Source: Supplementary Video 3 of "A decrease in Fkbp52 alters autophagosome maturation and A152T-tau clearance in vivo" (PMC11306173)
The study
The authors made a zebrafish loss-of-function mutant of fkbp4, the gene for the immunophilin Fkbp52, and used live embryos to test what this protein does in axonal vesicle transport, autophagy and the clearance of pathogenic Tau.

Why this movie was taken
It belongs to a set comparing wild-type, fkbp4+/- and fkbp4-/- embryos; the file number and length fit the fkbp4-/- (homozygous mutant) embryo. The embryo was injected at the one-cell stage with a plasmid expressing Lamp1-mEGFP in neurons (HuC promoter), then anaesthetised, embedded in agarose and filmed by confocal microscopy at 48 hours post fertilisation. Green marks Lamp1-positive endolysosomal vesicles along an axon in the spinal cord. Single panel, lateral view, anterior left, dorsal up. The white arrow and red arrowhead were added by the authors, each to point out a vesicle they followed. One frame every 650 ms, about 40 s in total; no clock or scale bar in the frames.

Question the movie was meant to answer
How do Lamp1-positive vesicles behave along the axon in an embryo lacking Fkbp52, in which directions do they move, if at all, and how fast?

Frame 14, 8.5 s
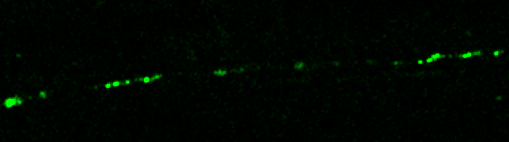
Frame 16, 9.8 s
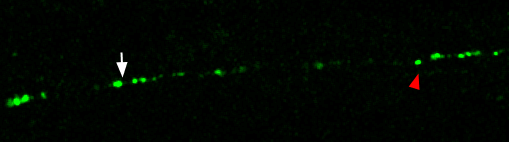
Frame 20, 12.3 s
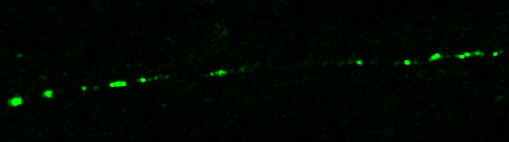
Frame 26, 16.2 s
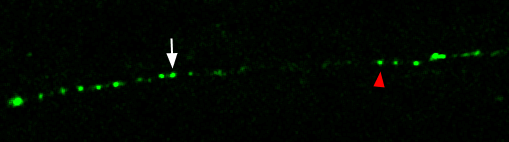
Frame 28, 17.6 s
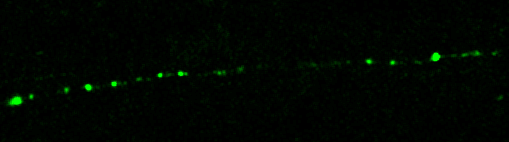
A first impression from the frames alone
Posterior-going vesicles seem to pick up parked vesicles, carry them a short way and drop them. Seen: a vesicle stays almost still next to the anterior cluster from 0 to 11.0 s. A brighter posterior-going vesicle reaches it at 11.7 s. The parked site then holds at most a faint spot, and one larger body moves on with shrinking steps. By 15.6 s this body resolves into a dim slow vesicle and a bright runner, both well posterior of the old site. Shortly afterwards a second bright vesicle, parked for about 14 s, is overlapped by the arrow vesicle at 14.3 s. Its site is left with only a dim spot, a bright oval travels on, and one member stops again a few percent of the axon further along, where it stays parked for more than 10 s. A third, shorter shift of a parked vesicle follows an arrival at about 33 s. The notes treat each case as a separate restart. Inference: the shared order (parked, contacted, moved together, dropped, parked again) suggests transient tethering or shared motors, a form of hitchhiking between endolysosomes, or contact that breaks a tether. It could explain how docked organelles are redistributed. Identities inside the overlaps are uncertain, and an anterior-going vesicle probably crosses the first body near 14.3 s. Spontaneous restarts that happen to coincide are also possible.

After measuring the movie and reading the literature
Passing lysosomes sometimes move along with parked ones
In living fish axons, 3 of 83 detected encounters ended with a parked lysosome-like vesicle leaving alongside a passing one for roughly 3 micrometres and stopping again, in a mutant and in a normal fish, but contact did not measurably raise the chance of leaving.

Lamp1 vesicles in this spinal axon run in both directions past many parked ones. The first reader proposed that posterior-going vesicles pick up parked ones, carry them a short way and drop them.

The idea that contact releases parked vesicles did not pass its test. Departures with a recent incoming vesicle numbered 12 of 30 across three movies against 10.0 expected. Per parked frame, departures were 15 of 377 with contact and 21 of 763 without, odds ratio 1.46, p=0.17. The samples are small, so a modest effect could be hidden. Most encounters do nothing: in the mutant the site emptied in 6 of 40 episodes.

Individual joint moves are nevertheless visible, in 3 of 83 episodes: 2 of 40 here, 1 of 28 in wild type, 0 of 15 in the heterozygote. In case 1 a dim vesicle rests near x=42 for 18 frames; a runner merges with it, the site empties, one body moves on with shrinking steps to x=60, and three bodies come out, matching three that went in. In case 2 two vesicles merge at frame 23, move as one oval for two frames and split; one then stays parked about 20 s. The dim spot left behind is a fixed structure seen before contact, so the parked vesicle did leave. Details of the report were wrong or weak: that vesicle had rested about 5 s, not 14, and the third case is ambiguous. Brightness is clipped, and in case 1 the outgoing runner is dimmer than the incoming one, so identities after overlap are inferred.

The behaviour does not require loss of Fkbp52. In wild type one member of a parked pair leaves just behind a runner and stops 21 pixels on, though a gap is visible, so this is not towing in contact. A wild-type vesicle going anteriorly also meets one going posteriorly, moves with it for several frames, then pauses and resumes its own direction. This is the most suggestive event, but vesicles here also reverse on their own.

What is seen is joint movement; cause and mechanism are untested. Coupling, a shared stretch of track and coincidence remain open with one colour, 650 ms frames and one axon per genotype.

The source paper reports only mean velocities. Tandem cargos and head-on reversals are described in COS-7 cells, and RNA granules ride on axonal lysosomes. I found no report of one axonal endolysosome briefly moving another, but searched titles and abstracts only. I judge this a real but rare traffic event of a known kind.

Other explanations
1. Coincident spontaneous restarts plus frequent crossings. For: both departure tests are null; spontaneous restarts (x=192; wild-type x=126 and 171) and spontaneous reversals (main x=31 at f27-28; wild-type x=240 at f19) occur. Against: matched movement as one body in case 2 (12 px per frame for two frames) and the seven-frame joint movement in wild type. About 40%.
2. Shared road condition (microtubule end, varicosity) slowing or releasing both. For: shrinking steps in case 1, repeated stopping at preferred places. Not excluded. About 15%.
3. Identity exchange. Pure exchange at the old site fails for cases 1 and 2, since both vesicles end past it; who is who afterwards is open. Possible for case 3.
4. Parked vesicle remains as the dim remnant. Rejected for case 1 (site empties) and case 2 (dim spot pre-exists).
5. Fusion then fission, or overlap of two axons in projection. Not excluded at 650 ms and one colour; a few percent each.

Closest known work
Nearest, PMC10645962 (opened): label-free tracking in COS-7 cells. Same: two cargos moving in tandem, and reversal after a head-on collision, interpreted as hitchhiking; the authors say the pick-up moment was hard to capture. Differs: not axons, not Lamp1-identified. What is left as new is only a description: brief joint movement of a parked and a passing Lamp1 vesicle in a living axon, 3 of 83 episodes.
PMC6890474 (opened): RNA granules hitchhike on Lamp1 lysosomes in axons; the passenger is RNA, not a lysosome.
PMC9718525 (opened): Lamp1 organelles in mouse axons in vivo pass and pause; passages read do not analyse contact outcomes.
PMC3585007 and PMC9882315 (abstracts only): zebrafish axonal lysosome transport; fungal hitchhiking on endosomes.

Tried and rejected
A first, looser departure test mixed flickering dim sites with true departures: main 23 of 83 site-frames with an incoming vesicle against 70 of 332 without; wild type 12 of 73 against 99 of 807; it was replaced by checks, which are also null. Mutant specificity rejected, since a case occurs in wild type. Dim-remnant account rejected for cases 1 and 2. Measurements against carrying: 34 of 40 mutant episodes left the site occupied; the other 4 emptyings in the mutant were not established joint moves; outgoing runner brightness in case 1 does not match the incoming one; the wild-type f32 pair separates at once; case 1's vesicle was already drifting slightly. In the wild-type head-on event the summed flux is 5,680 before, 4,883 merged and 4,897 after, compatible with two bodies but not proof. Encounter episodes include some at clusters and fixed dim sites, so the denominators are approximate. Video 1 left of x=60 and Video 2 left of x=210 were excluded because the traced path is poor there. The first script failed on a missing module.

